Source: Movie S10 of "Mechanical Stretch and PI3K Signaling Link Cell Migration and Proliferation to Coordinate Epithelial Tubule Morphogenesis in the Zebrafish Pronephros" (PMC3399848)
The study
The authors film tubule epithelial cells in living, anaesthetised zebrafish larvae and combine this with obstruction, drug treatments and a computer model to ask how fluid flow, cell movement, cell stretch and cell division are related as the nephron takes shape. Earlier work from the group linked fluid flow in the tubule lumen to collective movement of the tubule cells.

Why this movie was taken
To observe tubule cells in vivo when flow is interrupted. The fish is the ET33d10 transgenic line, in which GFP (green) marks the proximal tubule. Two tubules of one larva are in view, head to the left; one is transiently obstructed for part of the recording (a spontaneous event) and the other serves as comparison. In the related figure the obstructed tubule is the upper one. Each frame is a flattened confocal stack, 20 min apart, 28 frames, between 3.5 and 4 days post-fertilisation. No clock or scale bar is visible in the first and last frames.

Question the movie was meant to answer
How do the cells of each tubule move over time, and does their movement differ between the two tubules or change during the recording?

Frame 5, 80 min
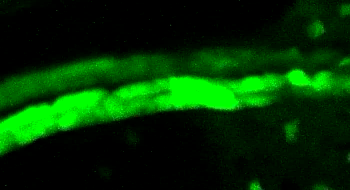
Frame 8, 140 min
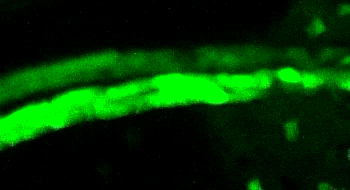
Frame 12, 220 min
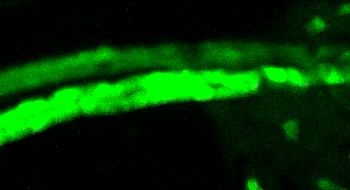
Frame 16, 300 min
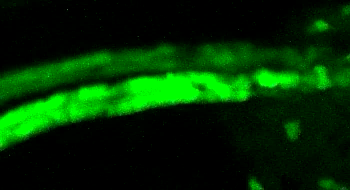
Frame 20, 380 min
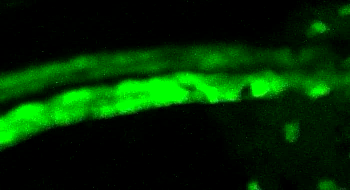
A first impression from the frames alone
Migration restarts hours after the tubule deflates. Seen: the upper tubule narrows and brightens between 60 and 80 min, slides on tailward until about 140 min, nearly stalls, creeps headward between about 240 and 300 min, and matches the lower tubule by about 380 min. It never visibly refills. Established: this migration depends on luminal flow in earlier work. Inference: either flow returned much later than the deflation, or cells need hours to sense flow and rebuild front-rear polarity, or crowding toward the head had to relax first. The lag could reveal a response time of the flow-sensing machinery.

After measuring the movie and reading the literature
Kidney tubule cells restart hours after deflation
In the one blocked fish kidney tubule seen to deflate, the cells' backward slide slowed sharply at once, but they took about three more hours to crawl forward as fast as the neighbouring tubule; fluid flow was not recorded, so the cause of the delay is unknown.

In the young zebrafish kidney, tubule cells crawl toward the head, and earlier work links this to fluid flowing past them. Here one of two tubules in a larva was spontaneously blocked. The movie carries no flow marker, so the cause of what follows cannot be decided from it.

The event itself is real, in 1 of 1 deflating tubule. Between frames 4 and 5 (60-80 min) the blocked tubule brightens in 4 of 4 windows and draws in by 2-5 px, while the skin barely moves. One width measure disagrees in 2 of 4 windows, for a reason visible in the profiles. Before this, 6 of 6 tissue marks slide tailward, on average 13.6 px/h. All six then slow; five of six still creep tailward at 180-220 min. All are headward by 280-340 min and match the lower tubule by about 280-320 min. Subtracting the lower tubule's speed removes drift and gives the same course, with breaks near 85 and 250 min. The first reader therefore missed the sharp slowing at deflation and put the match about an hour late. A focus and skin shift at frames 13-15 blurs the turn.

Why the delay? Late or weak flow is the single most likely cause, because nothing shows flow returning at deflation. A true response lag in the cells is less likely but open. A faint central line near the restart might mean reopening of the lumen, but a lower-tubule window changes too. The paper's model has no memory: 4 of 4 tracked simulated cells move headward at full speed in the first output frame after flow is restored. That run restores flow when the tissue has nearly relaxed, so relaxation balancing an early return is not excluded.

The surgical-obstruction movie does not repeat the lag clearly. Two of two tubules slide, stop and pause without an abrupt deflation, and only one of two then turns headward. That weakens any special role for deflation, as does an hours-long delay after drug washout in Fig. S7C.

The authors report the reversal and say migration returns once the obstruction resolves. Their figure stops at one hour, before deflation, and they give no timing. The nearest other work opened describes restart after a wounded tubule regains patency. What is left as new is the timing in one tubule, provisionally, since the 2009 founding paper could not be opened. Timed release with a flow tracer would decide it.

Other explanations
1. True response lag in cells or tissue after prompt return of flow (about 25%). For: zebrafish endothelium mostly polarises within 4.5 h of flow onset. Against: intersegmental endothelium does so within 30 min; no flow reading; 1 tubule.
2. Relaxation of cells crowded toward the head balances a promptly returned flow drive (about 20%). For: the model has this spring term; the creep is slow and tailward. Against: headward motion is at full speed (5-6.5 px per output frame) in the first frame after flow is restored in 4 of 4 simulated cells, and one exponential fits poorly. But that run restores flow after relaxation is nearly complete, so early restoration is untested.
3. Re-spacing runs its course regardless of flow (about 8%). For: S11 shows slide, arrest and pause in 2 of 2 tubules without abrupt deflation. Against: in S10 the break falls in the deflation interval. 
4. Drift, focus or stage artefact (about 2% for the lag; more for the exact turn): upper-minus-lower speed gives the same course.

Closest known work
Nearest opened: PMC3399848 (source): same event, reversal and return reported. Left as new: the timing, that is, slowing in the deflation interval and about 3 h to match the neighbour, in 1 tubule.
PMC9322613 (opened): cells in front of a wound resume headward migration only after the gap is bridged and patency restored; same reversible switch, but wound-driven, and no lag after deflation in the passages read.
PMC6131511 (opened): injury briefly reverses pronephric migration; repair is largely independent of flow.
PMC4895482 (opened): flow-induced endothelial polarity, mostly within 4.5 h, within 30 min in intersegmental vessels; different tissue.
PMC5069491 (opened): earlier caudal movement by distal pulling.
PMC10052950 (opened): nothing relevant in the hits.
Not available or not opened: PMC2613420 (Vasilyev 2009), the founding flow-migration paper, and Palmyre 2014. Either could report recovery timing, so absence in print is provisional.

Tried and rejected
Skin-corrected positions alone were unsafe at frames 13-15 (skin and tubules disagree), so upper-minus-lower speed was used as well. Half-maximum width was rejected as a deflation measure: it rises in 2 of 4 windows. The lumen-dip index was rejected as evidence of refilling: it finds a lumen in one lower window (0.11-0.17), but another lower window changes with the upper ones and 2 of 4 upper windows show nothing. First S9 trackers failed, replaced by nearest-dot tracking. Weak correlation minima: U145 0.39, L80 0.50, S11 obs200 0.28, S11 contra280 0.44. One mark (U110) turns near frame 8-10, earlier than the other five, so the restart may not be simultaneous along the tubule. Fig. S7C also goes against a special role for deflation: hours-long delay and transient reversal occur there after drug washout.

